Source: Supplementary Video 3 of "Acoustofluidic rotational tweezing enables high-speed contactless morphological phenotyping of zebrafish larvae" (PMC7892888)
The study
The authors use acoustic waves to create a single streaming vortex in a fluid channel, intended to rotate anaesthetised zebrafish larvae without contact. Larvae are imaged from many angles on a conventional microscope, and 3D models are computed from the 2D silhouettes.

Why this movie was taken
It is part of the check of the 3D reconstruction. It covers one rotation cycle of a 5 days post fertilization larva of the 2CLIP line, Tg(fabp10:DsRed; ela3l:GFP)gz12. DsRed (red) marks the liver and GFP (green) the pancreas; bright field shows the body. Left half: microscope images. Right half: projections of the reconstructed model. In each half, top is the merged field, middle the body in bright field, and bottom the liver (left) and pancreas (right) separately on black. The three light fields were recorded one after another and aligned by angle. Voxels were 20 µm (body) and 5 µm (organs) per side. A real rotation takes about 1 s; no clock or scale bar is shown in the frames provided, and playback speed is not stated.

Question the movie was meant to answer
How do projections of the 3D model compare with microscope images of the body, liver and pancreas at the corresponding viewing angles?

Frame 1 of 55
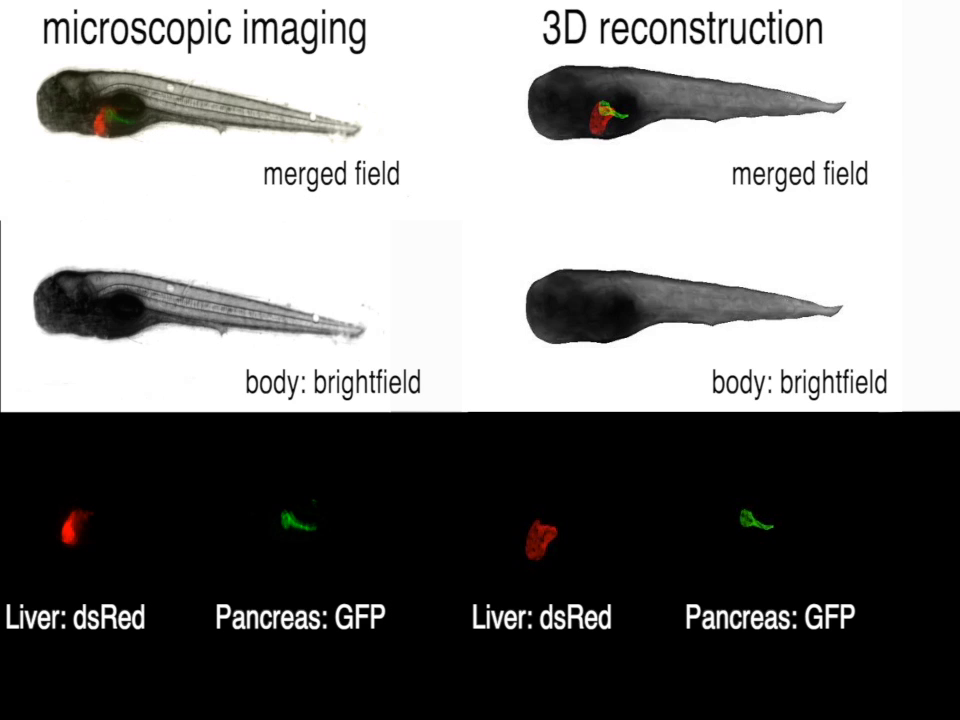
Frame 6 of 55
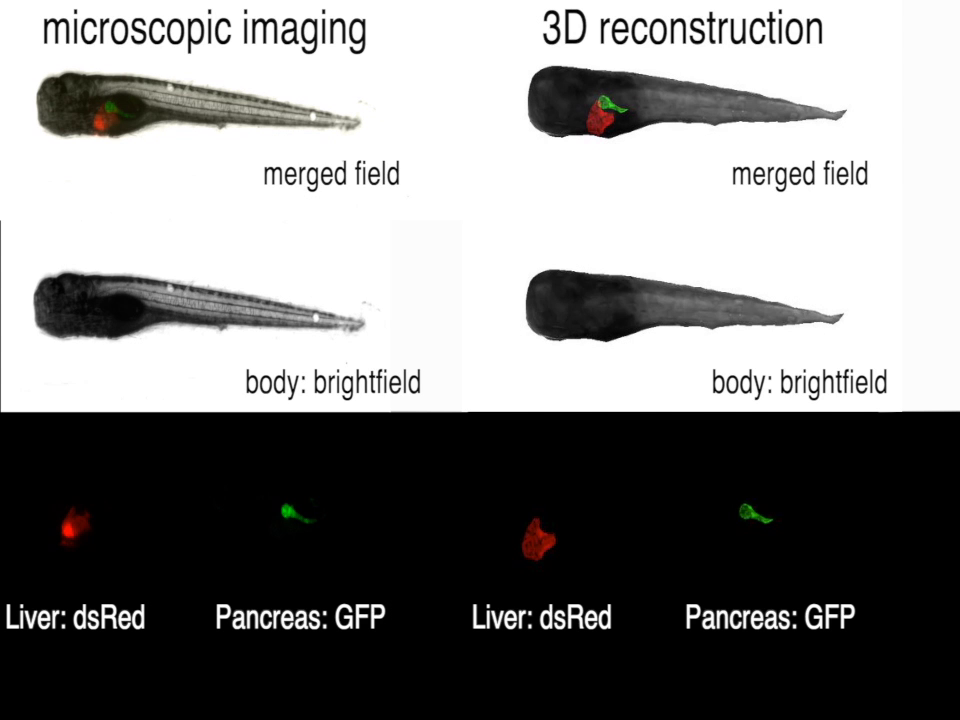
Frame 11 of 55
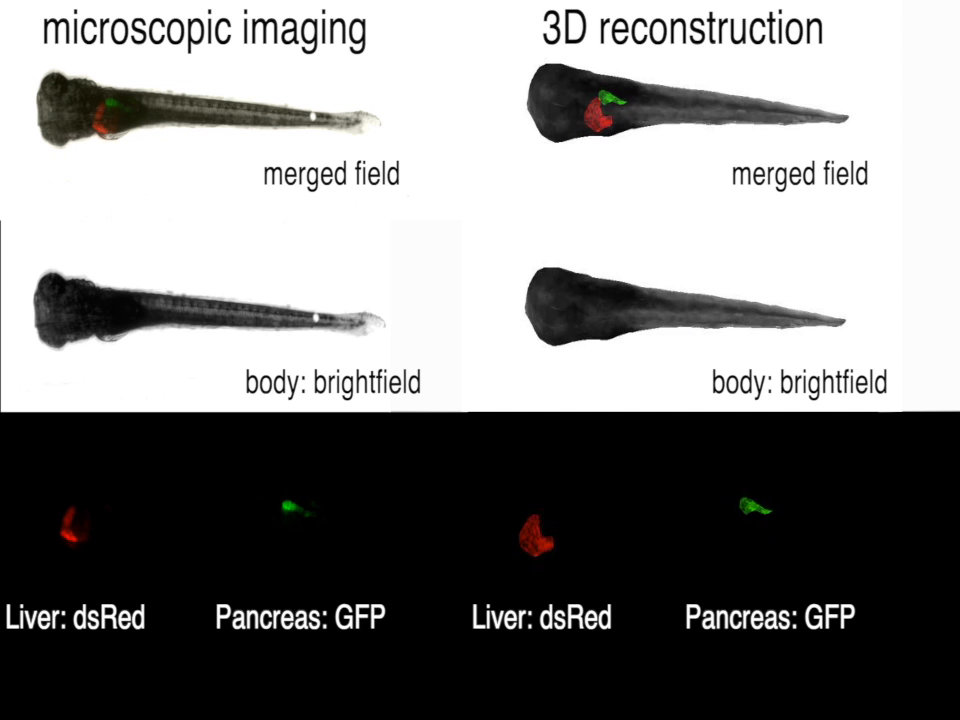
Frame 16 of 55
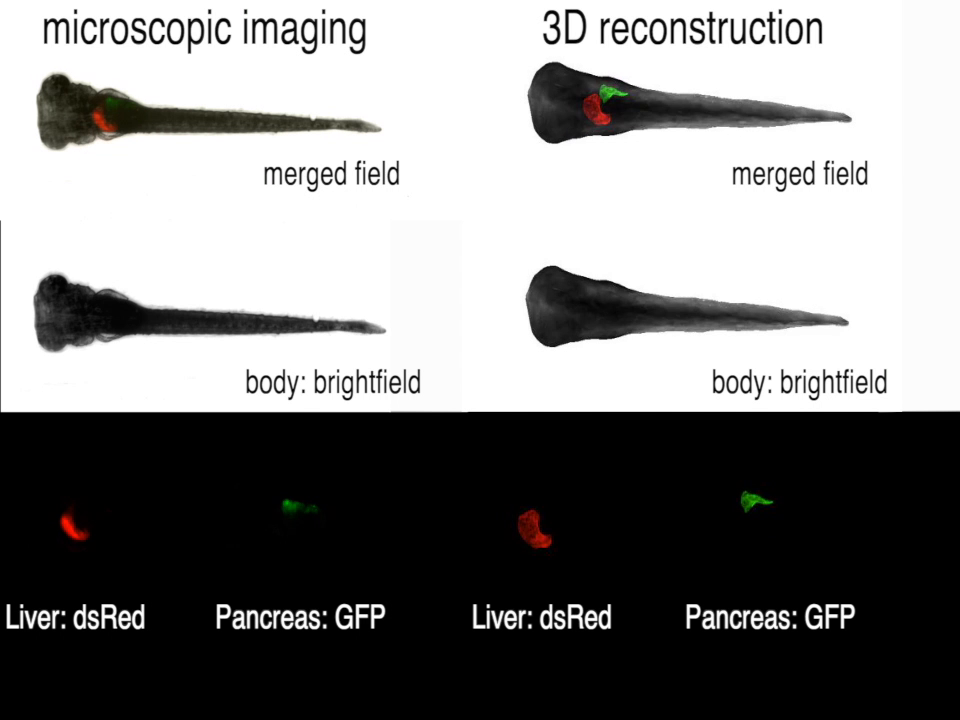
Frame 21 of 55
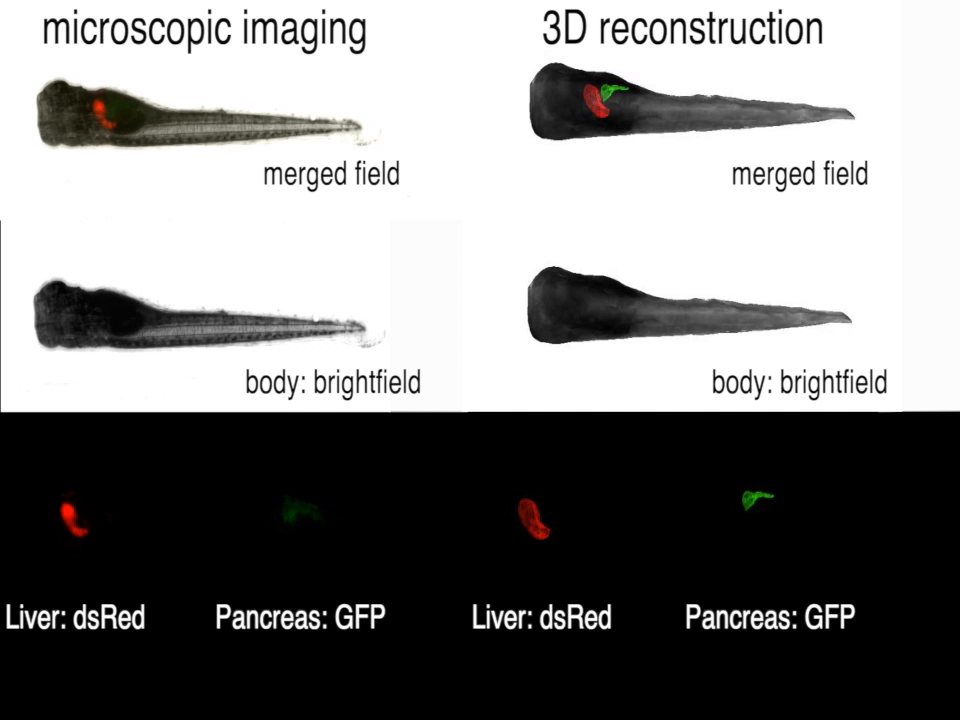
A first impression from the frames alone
Gland brightness implies a mirrored image, or less likely a left-right reversed larva. Seen: with head left and back up (frames 1, 4, 53, 55) the acinar GFP is clearest. On the opposite flank (frames 24-30) DsRed is strong while GFP is diffuse or fading, and both glands are dimmest in the second back-to-belly view (frames 40-44). Known: the large liver lobe is on the left and the pancreas on the right in larvae of this age, and an unmirrored fish with head left and back up shows its left flank. Inference: the clear-pancreas flank should be the right one, so the image is probably mirrored; a reversed larva would look the same. Orthographic silhouettes cannot by themselves tell a shape from its depth-mirrored twin turning the other way, so a model built from them could inherit the wrong handedness while still matching every view.

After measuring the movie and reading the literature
Fish movie and 3D model look mirror-reversed
In this movie of one fish larva, and in the 3D model built from it, the pancreas appears on the left instead of the normal right; because nine of ten other larvae look the same way round and another figure in the paper looks the normal way round, a flipped image is more likely than a reversed fish, though no calibration image proves it.

No calibration image, lettering or heart view exists to settle this directly, so the cause is inferred. In a normal larva of this age the pancreas is on the right and the liver on the left (earlier stage). Does this movie, of one larva, show that?

The observation holds. With head left and back up, pancreatic GFP is brightest and sharpest (peak 198, frame 4). On the opposite flank it is softer (peak 106, frames 25-27), then falls to 3-4% of its maximum at frames 40-44, where liver DsRed falls to about a third. Total GFP on the two flanks differs by only about 17%, so brightness alone is weak evidence. Position is stronger: in frames 13-20 the pancreas lies above the liver, and half a turn later below it.

Everything turns on whether frames 13-20 show belly or back. Bright field did not settle it. I infer belly because both glands are bright there and dim half a turn later, although recorded in separate passes, and because the paper's flow maps and drawings have the side nearest the lens moving up the image. In a belly view with head left, a normal fish has its left side up. Here the pancreas is up. Either the image is mirrored or the fish is reversed.

Other larvae make a reversed fish unlikely. In Video 5, sharp elongated liver views lean the same way as here in nine of ten larvae (97 frames to 8; blurred views 16 to 35). Larva 7 goes the other way, on two frames. An earlier brightness ranking was mixed, and the sharpness split was chosen after seeing crops and works poorly on the main movie itself. Video 5 does not rule out that I have near and far reversed throughout.

The best check on that is Supplementary Fig. 11: one control larva, head left, back up, ear in focus, liver apparently on the near flank, crescent leaning the opposite way. That is normal anatomy. On this reading the paper contains both hands. Fig. 3c's model also puts the pancreas on the left, and validation against the same images cannot reveal a flip. Liver volume and area are unaffected (inference).

The microscope is upright, which should not mirror, so the source of a flip is unknown. I rate mirroring about 80%, misjudged near and far sides about 14%, a reversed larva about 2%. It is an unreported handling artefact, relevant to anyone reusing these images for left-right anatomy, and not a biological finding. Figs 1, 4 and 5 were not opened.

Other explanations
A. Left-right reversed larva (situs inversus): about 2%. Would explain Video 3 alone. Against: 9 of 10 Video 5 larvae share its handedness.
B. Image not mirrored, with near and far sides misjudged (frames 13-20 are the back view): about 14%. Video 5 does not exclude this, since the same misjudgement could apply to every larva there. For: bright field did not settle belly v back. Against: both glands would have to be brightest through the back, and it contradicts the paper's flow direction and drawings and the opposite lean in Supplementary Fig. 11.
C. GFP flank difference is focus only: about 3% as a full account. Focus may add to the twofold peak difference, but does not explain the side-to-side order of the glands or both fading at one angle.
D. Lamp drift, bleaching or display scaling: under 1%; first and last views match.
E. Supplementary Fig. 11 is the flipped set and the main movie is true: under 1%, since Fig. 11 matches known anatomy; the paper would still contain both hands.

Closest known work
Nearest: PMC7892888 (source; opened): same images and model, no comment on handedness found. Left as new: only the inconsistency itself.
PMC13398842 (opened at passages): pancreas on the right in 5 dpf larvae; reference anatomy, not a mirrored image.
PMC9816872 (opened at passages): left liver, right pancreas, and true situs inversus at 48 hpf; the biological lookalike.
PMC3128613 (abstract only): liver/pancreas position disrupted in fgfr2c morphants; similar appearance, different cause.
PMC5374315 and PMC7526460 (opened at passages): no useful passage on side.
One search on mirrored images and handedness in reconstruction found no report of this flip; that is a thin search. From memory, the depth-reversal ambiguity of orthographic silhouettes is textbook knowledge.

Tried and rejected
First GFP measurement included caption text and gave false flatness; redone.
Ranking Video 5 livers by brightness gave a mixed result: bright thirds leaned the main way on average in 7 of 10 larvae; larvae 7, 8 and 9 averaged +0.21, +0.01 and +0.03. The same measure in the main movie gave only r = -0.35. I then used elongated views split by edge sharpness, a choice made after seeing the crops in a check, so it is not a blind test. Frames within a larva are not independent; the useful count is 9 of 10 larvae.
Blurred views did not reverse in every larva: larva 10 was 4 to 0 the main way, larva 4 was 4 to 4, larva 1 had none.
Bright-field melanophores and jaw did not separate back from belly: the head carries a texture that hardly changes between views. Chip lettering, heart looping and Video 6 models gave no usable test.

